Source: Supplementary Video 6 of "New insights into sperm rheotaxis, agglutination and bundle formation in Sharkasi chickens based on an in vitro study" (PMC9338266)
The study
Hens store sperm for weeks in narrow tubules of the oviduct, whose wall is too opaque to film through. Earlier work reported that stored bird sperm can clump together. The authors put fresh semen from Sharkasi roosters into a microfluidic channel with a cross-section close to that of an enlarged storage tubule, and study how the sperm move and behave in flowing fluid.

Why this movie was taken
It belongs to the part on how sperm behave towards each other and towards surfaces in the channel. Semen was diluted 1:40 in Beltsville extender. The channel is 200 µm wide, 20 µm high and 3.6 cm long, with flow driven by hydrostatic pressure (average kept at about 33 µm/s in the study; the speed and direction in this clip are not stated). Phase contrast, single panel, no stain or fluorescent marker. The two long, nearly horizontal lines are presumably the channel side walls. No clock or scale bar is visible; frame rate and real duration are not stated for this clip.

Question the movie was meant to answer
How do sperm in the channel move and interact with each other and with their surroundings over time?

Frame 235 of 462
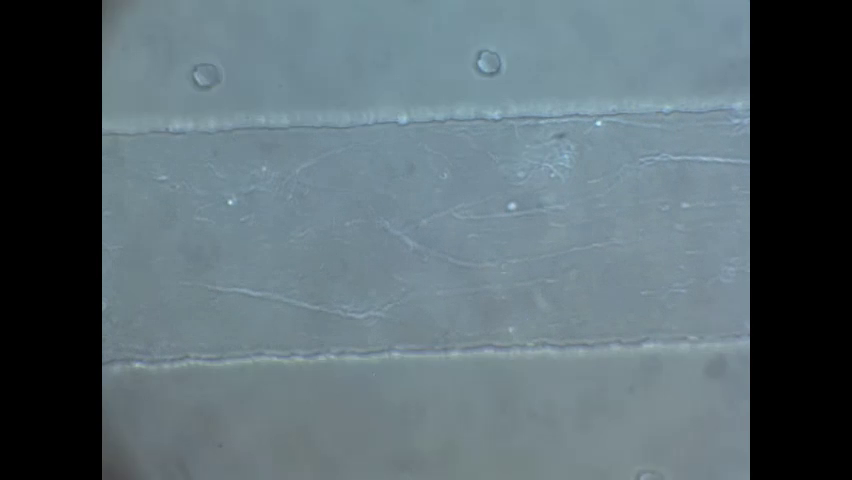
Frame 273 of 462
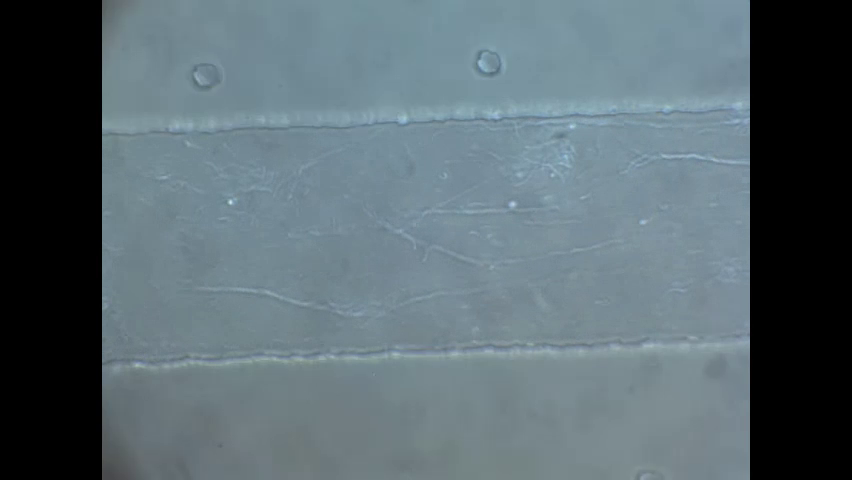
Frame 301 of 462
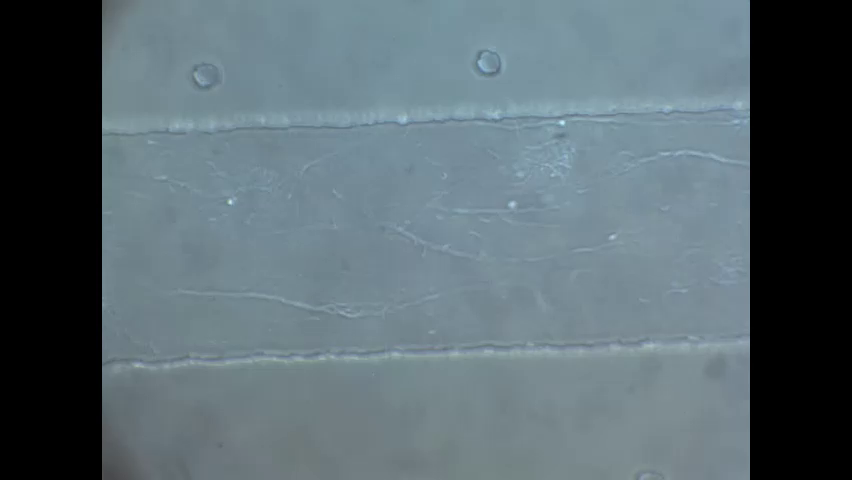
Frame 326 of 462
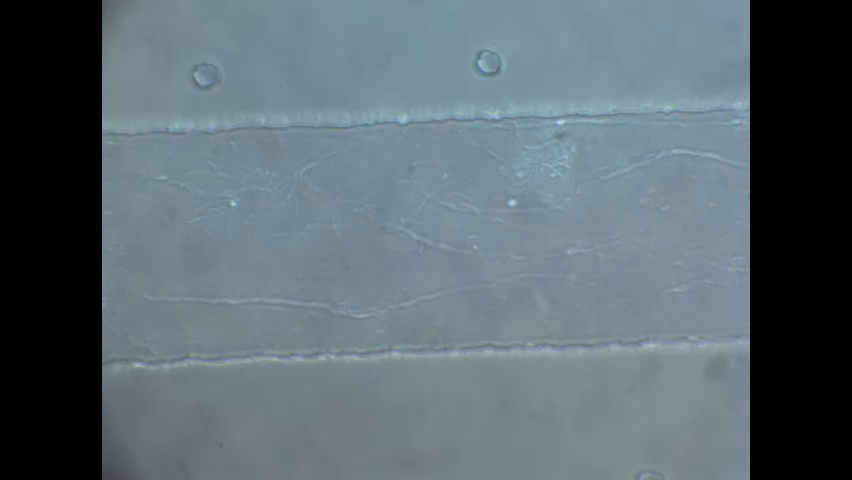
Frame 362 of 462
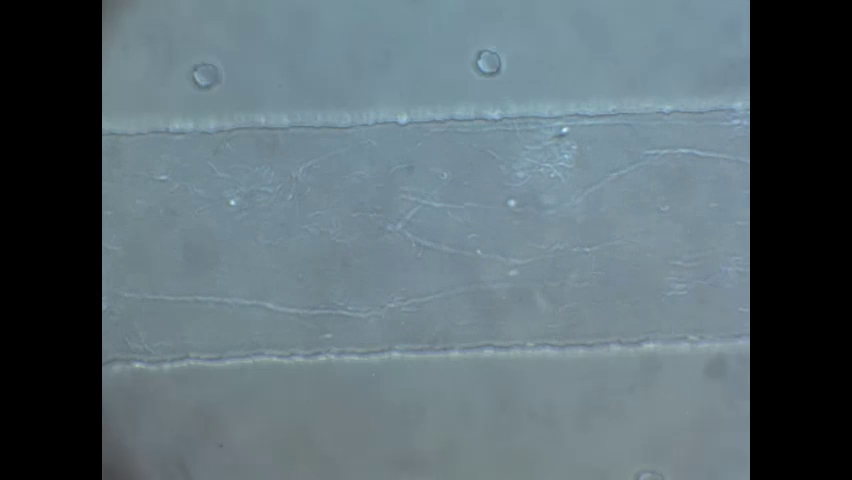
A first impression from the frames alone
A supposedly drifting body crosses the stream obliquely and then turns parallel to a lane. Seen: the body first runs nearly along the channel (224-235). It bends to a path of roughly 20 degrees to the axis near the small fixed hook (about 251), holds that slant through the central group, shifting about 60 µm sideways by about 362, then runs nearly along the channel again beside the opposite-wall lane (about 369-435). Its pace also seems somewhat higher while crossing (about 301-362) than before or after. Known: in straight laminar flow a passive body should follow lines parallel to the walls. Inference: the slant favours swimming or deflection by obstacles over the simple drift the notes preferred, and the final turn may be alignment to a lane without capture.

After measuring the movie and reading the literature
A moving cell veers at a snag
In one film, one bright cell-like body slows at a small fixed snag, slants about 50 micrometres across the channel, brushes a strand of sperm and then runs roughly along the channel again; the film cannot show whether it steered itself or was pushed.

What cannot be tested comes first. There are no beads, no immobilised cells, no stated flow direction and no resolvable tail beat: only 162 of 462 frames are distinct pictures. The cause of the path therefore stays open.

The path itself is real, in one body of one. A bright body enters from the right, runs along the channel, nearly stops at a small fixed hook, slants toward the opposite wall and later runs roughly along the channel. Tracked from frame 209 to 461 without stage drift, it slants 24 deg at 251-301 and 17 deg at 301-362, moving about 58 pixels, or 51 µm, sideways. It stays continuous through the overlap with the central strand.

Two details of the first reading fail. The body is fastest before the hook (2.0 px/frame), drops to 0.64 there, and crosses at 1.55, the same as just after the turn (1.56). The final leg wanders between about -2 and 13 deg, so alignment to a lane is not shown.

A filament of about 50 pixels trails the body before the hook (nine pictures), suggesting a sperm, but it is clear in only one or two of five legs. A second body without a visible filament slants 22 deg and then follows the wall, which weakens the argument that a slant means swimming.

Deflection is best supported at the hook, where slowing and bend coincide. Beyond it the evidence divides. Three other long tracks starting near the hook's position along the channel slope toward the same wall, at 7.6, 13.9 and 21.8 deg, and two farther left slope the other way. Yet other fragments break that pattern, the few movers along the focal path tilted oppositely, and the strand's fitted angle is shallower than the body's. Neither guidance nor swimming is proved.

All 17 long track fragments go left, about 12 bodies. Fig. 2B has a leftward flow arrow and three Video 8 round bodies go left within 4 deg of the axis, but Videos 1 and 2 carry rightward arrows. Upstream or downstream travel is unsettled. Slanted legs of at least 16 deg recur in Video 8 (5 of 7 measurable tracks) and Video 7 (9 of 18), so a slant alone is ordinary here.

The source text and Figs. 2 and 3 do not describe this path. Diagonal near-wall courses and contact scattering are published for mammalian sperm. What is left is one rooster-semen example of modest interest.

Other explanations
(1) Active swimming with self-generated slant and realignment, about 35%. FOR: a filament of about 50 px trails the body at 212-235 (9 pictures) and, tilted, at 369-397; speed recovers after the stall; neighbours at similar places take different angles; 3 of 3 Video 8 round bodies stay near the axis. AGAINST: the filament is clear in 1, arguably 2, of 5 averaged legs; no tail beat resolvable; a second body with no visible filament (36 pictures) slants 22 deg and then runs along the wall about 60 px lower. That comes close to the first reader's own refuter, though its motility is unknown. (2) Passive drift on straight streamlines, about 5%: contradicted by the slant. (3) Drift while held by a sticky thread, about 7%: the filament lies over the hook at 240-258, no link seen later. (4) Identity swap or codec artefact, about 3%. Flow: all 17 of 17 long track fragments go left (roughly 12 bodies, since the focal body gives 2 fragments and others were split), as do 12 of 12 in an overlapping second tracking. Fig. 2B prints a leftward flow arrow and Video 8 round bodies go left, but Videos 1 and 2 carry rightward arrows, so upstream or downstream travel here is not settled.

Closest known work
PMC4031982 (opened in passages) is nearest: human and bull sperm near walls in flow swim diagonally upstream with a transverse component attributed to flagellar chirality. Same: slanted courses in flow. Different: mammalian, measured flow, no snag. PMC7299960 (opened in passages): human sperm in microchannels form lanes and scatter by contact. PMC9338266 (source, opened): bundle adhesion to debris, no single-cell deflection. PMC4804285 and PMC6237856 not opened (abstracts only). A pillar-collision search returned nothing relevant. Left as new: only a single rooster-semen example of a snag contact followed by a slant without capture.

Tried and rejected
Rejected as causes of the bend: stage drift, identity swap, keyframe jumps. Rejected: pace rise while crossing. Inconclusive: lagged correlation for flow, which gave only slow leftward signal and no rightward peak among the fast speeds tested; local movers as tracers, too few and noisy. Not run: search for other bodies meeting the hook, flow simulation around the clump, tracking of Videos 1, 2 and 5.

